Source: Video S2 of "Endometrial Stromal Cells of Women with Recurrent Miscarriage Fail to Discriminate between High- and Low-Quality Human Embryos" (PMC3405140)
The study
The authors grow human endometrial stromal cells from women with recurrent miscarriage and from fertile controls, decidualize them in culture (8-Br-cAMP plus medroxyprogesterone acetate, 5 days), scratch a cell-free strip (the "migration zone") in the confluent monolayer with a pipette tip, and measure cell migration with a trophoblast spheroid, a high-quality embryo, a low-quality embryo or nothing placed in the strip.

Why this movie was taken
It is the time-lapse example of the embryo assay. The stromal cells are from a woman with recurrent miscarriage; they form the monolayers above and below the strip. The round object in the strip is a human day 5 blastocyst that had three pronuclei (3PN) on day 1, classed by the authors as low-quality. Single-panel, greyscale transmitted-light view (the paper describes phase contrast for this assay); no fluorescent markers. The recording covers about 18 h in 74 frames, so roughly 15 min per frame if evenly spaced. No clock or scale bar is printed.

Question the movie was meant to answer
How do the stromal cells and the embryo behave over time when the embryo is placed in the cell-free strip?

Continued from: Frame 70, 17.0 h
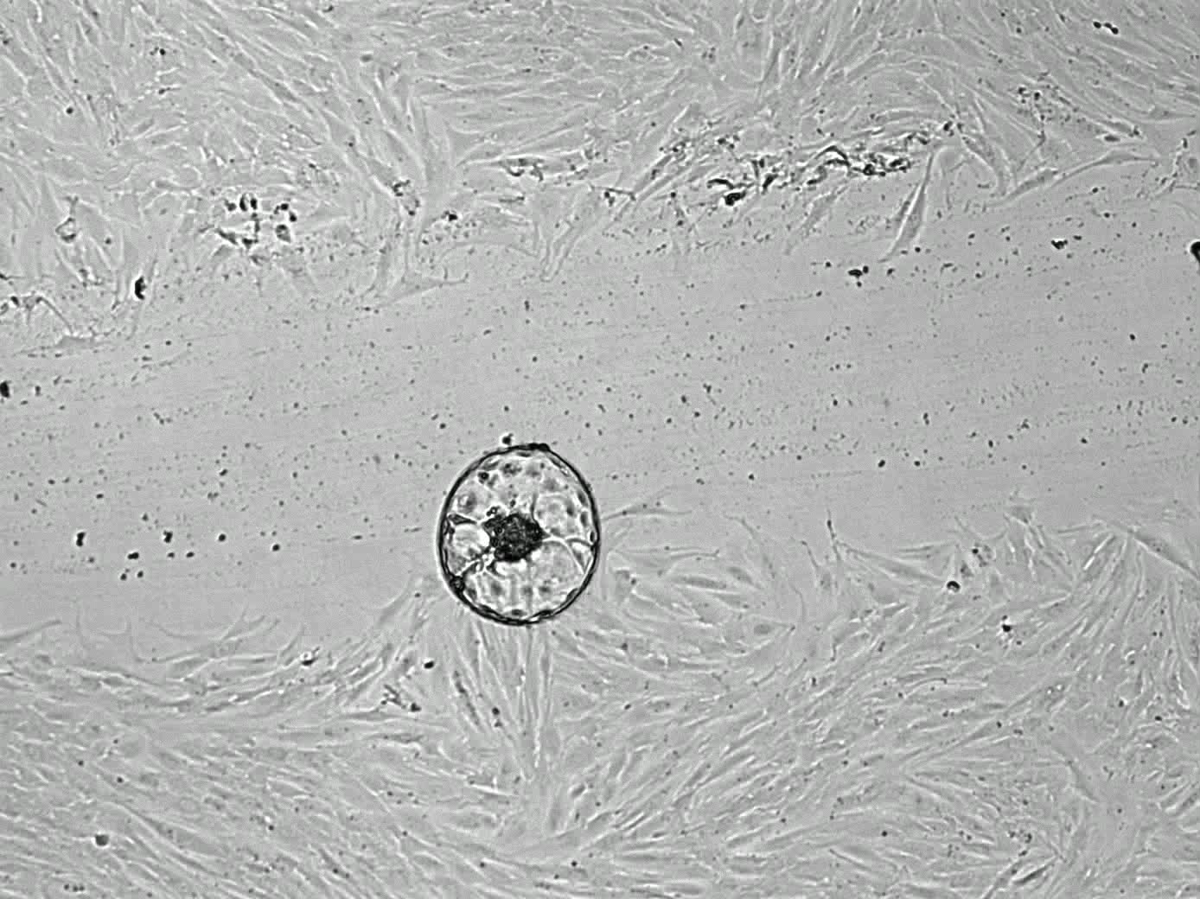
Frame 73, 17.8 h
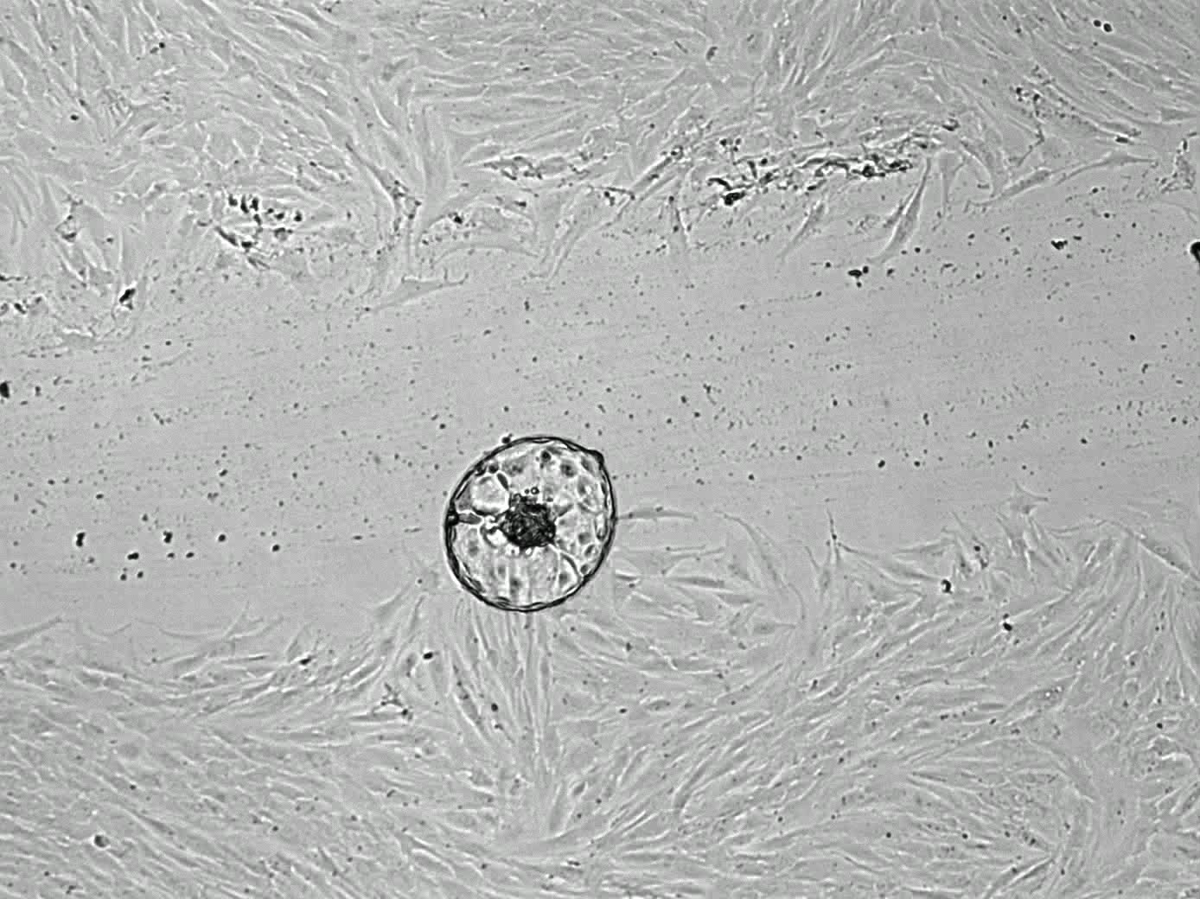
The blastocyst is spinning nearly as a rigid body and is still not anchored. Its rim bump and the dark wall cells swing the same way by about 30–45°, and its strands and oval outline turn with them. The outline, now about an eighth longer than wide, therefore belongs to the embryo itself. The presumed inner cell mass stays near the centre and travels with the embryo, so spin about a vertical axis now explains the motion better than the roll I suggested at 17.0 h. After a brief dip, the embryo moves about a tenth of its diameter along the wound and into the gap. Off-centre stromal traction could turn it, but so could currents. It gains about another 1–2% in diameter around an open cavity, so the trophectoderm is still sealed and pumping.

The lower leader cell withdraws its upper prong and straightens along the other, probably as one protrusion wins adhesion, but hardly advances. The forked upper cell narrows along the wound, and its former star becomes a slim wedge. After nearly 18 h the gap remains wide, and neither sheet shows clear attraction to the embryo.

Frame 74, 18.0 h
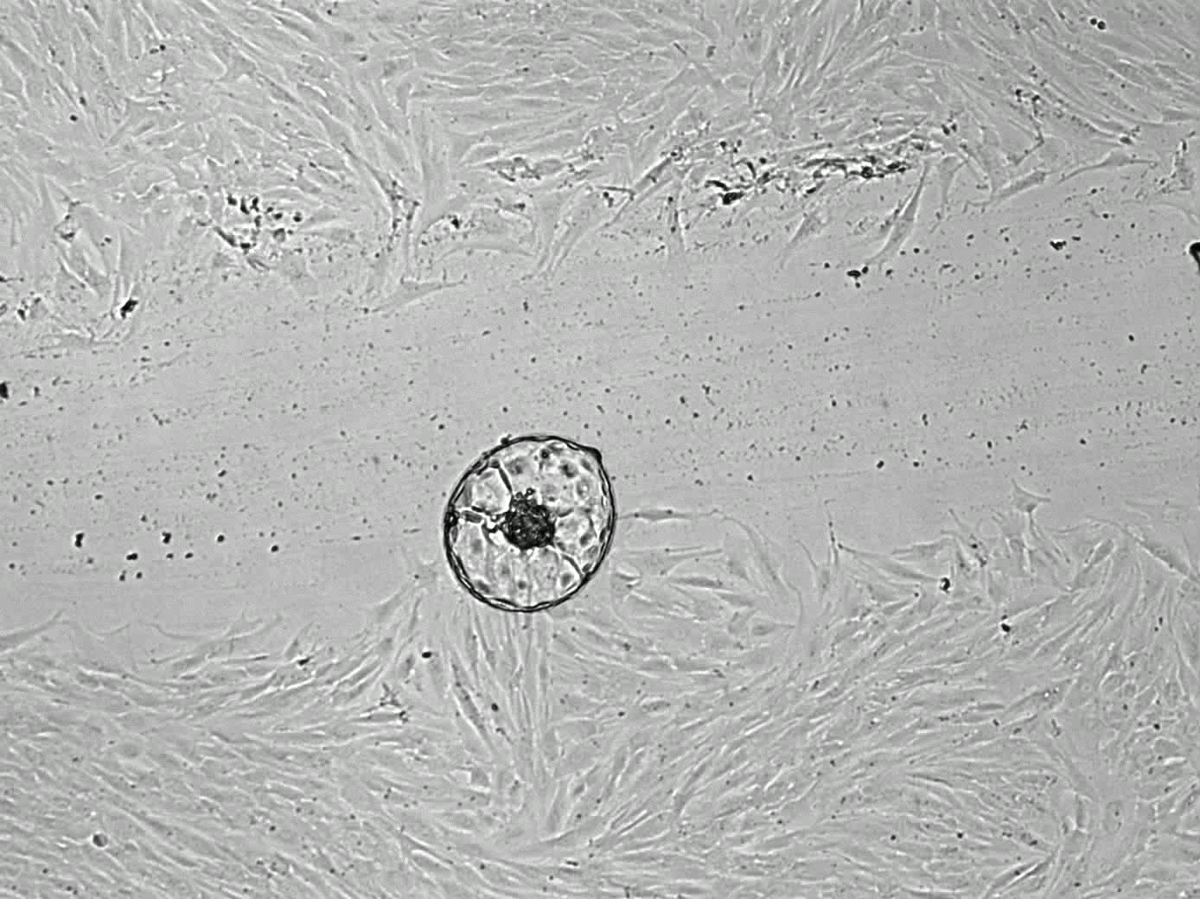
The blastocyst has stopped spinning and drifting for this single interval: its rim bump, dark wall cells and outline keep their places. Earlier pauses gave way to renewed movement, so this one does not show attachment. The strands between the presumed inner cell mass and the wall look thinner and sharper, but a slight tilt or focus change could do that without any remodelling. The trophectoderm still encloses an open cavity, with no measurable expansion.

The lower leader cell draws out into a slim spindle along the wound, probably by contracting around one dominant axis, while its rear process still meets or underlies the embryo. The branched upper cell gains no ground.

Over 18 h the stroma has migrated mainly as individual leaders into free space, leaving a wide gap. Nothing here demonstrates attraction or inhibition by this embryo; that needs the matched empty-strip and high-quality-embryo controls.

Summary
Endometrial stromal cells close a wound by protruding, adhering and pulling into free space; around an implanting embryo, similar movement is thought to help enclose it. Here the stroma first lagged. The lower sheet extended processes by 5.7 h and met or underlay the blastocyst's outline by 7.9 h. The upper sheet, edged by damaged cells, followed about two hours behind: its first clear process passed the rim at 7–8 h, and several were in the gap by 10.6 h. Both then sent out individual leaders, including one that left the lower sheet beside the embryo from 13.8 h and an upper one that forked, paused and then drew out along the wound. At 18.0 h most of the gap remained open.

The blastocyst's trophectoderm probably pumped sodium, with water following, behind tight junctions. The embryo grew about 45% in mean diameter, roughly threefold in volume if near-spherical, at an almost constant 2.5% of its starting diameter per hour to the end, and became slightly oval. It drifted and rolled early, glided along the wound, moved back from about 14 h, and spun at 16.3–17.8 h. It showed neither hatching nor firm attachment; the small body at its edge was debris on the dish.

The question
The movie answers this partly. It clearly shows stromal cells from a woman with recurrent miscarriage migrating in the presence of a 3PN blastocyst, and lower-sheet cells coming to flank or underlie it (compare 0.0, 10.6 and 18.0 h). The embryo therefore does not block their approach. It expands and keeps moving, so stable adhesion is not shown.

The movie does not show whether the embryo attracts or slows these cells. The nearest sheet reached it first, but cells far from it also advanced, including an upper leader more than two embryo diameters away, and leaders turned along or away from it (15.5 and 18.0 h). One recording without empty-strip, high-quality-embryo or fertile-donor controls cannot separate embryo signals from free space. In later work, medium from high-quality embryos sped up decidualized stromal cells from fertile women, while medium from fragmented embryos had no effect (PMC5949101), so such controls matter.

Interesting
The 3PN blastocyst expands throughout, with no collapse in any frame. Its diameter rises almost in a straight line, as expected if each patch of wall keeps moving fluid at a similar rate. An abnormal pronuclear count may leave epithelial pumping and sealing intact; 3PN embryos can have good morphology (PMC5949101). I am confident of the growth, less so of the mechanism; ouabain, a dextran leak test and matched 2PN embryos would test it.

Strands join the presumed inner cell mass to the wall and persist while it changes from angular (10.6 and 15.5 h) to rounded (18.0 h). They may be the cytoplasmic strings known between inner cell mass and mural trophectoderm in human blastocysts (PMC9366165), and could carry tension or signals. I am moderately sure they are real, but rotation confounds the shape change. Confocal imaging with membrane and lineage markers, then laser cutting, would test this.

The embryo spins late, while a leader's rear process meets or underlies its outline. Stromal traction might turn it, but currents could too, so my confidence is low. Tracking inert beads of similar size and mass, blocking myosin, and imaging contacts from the side would separate these explanations.

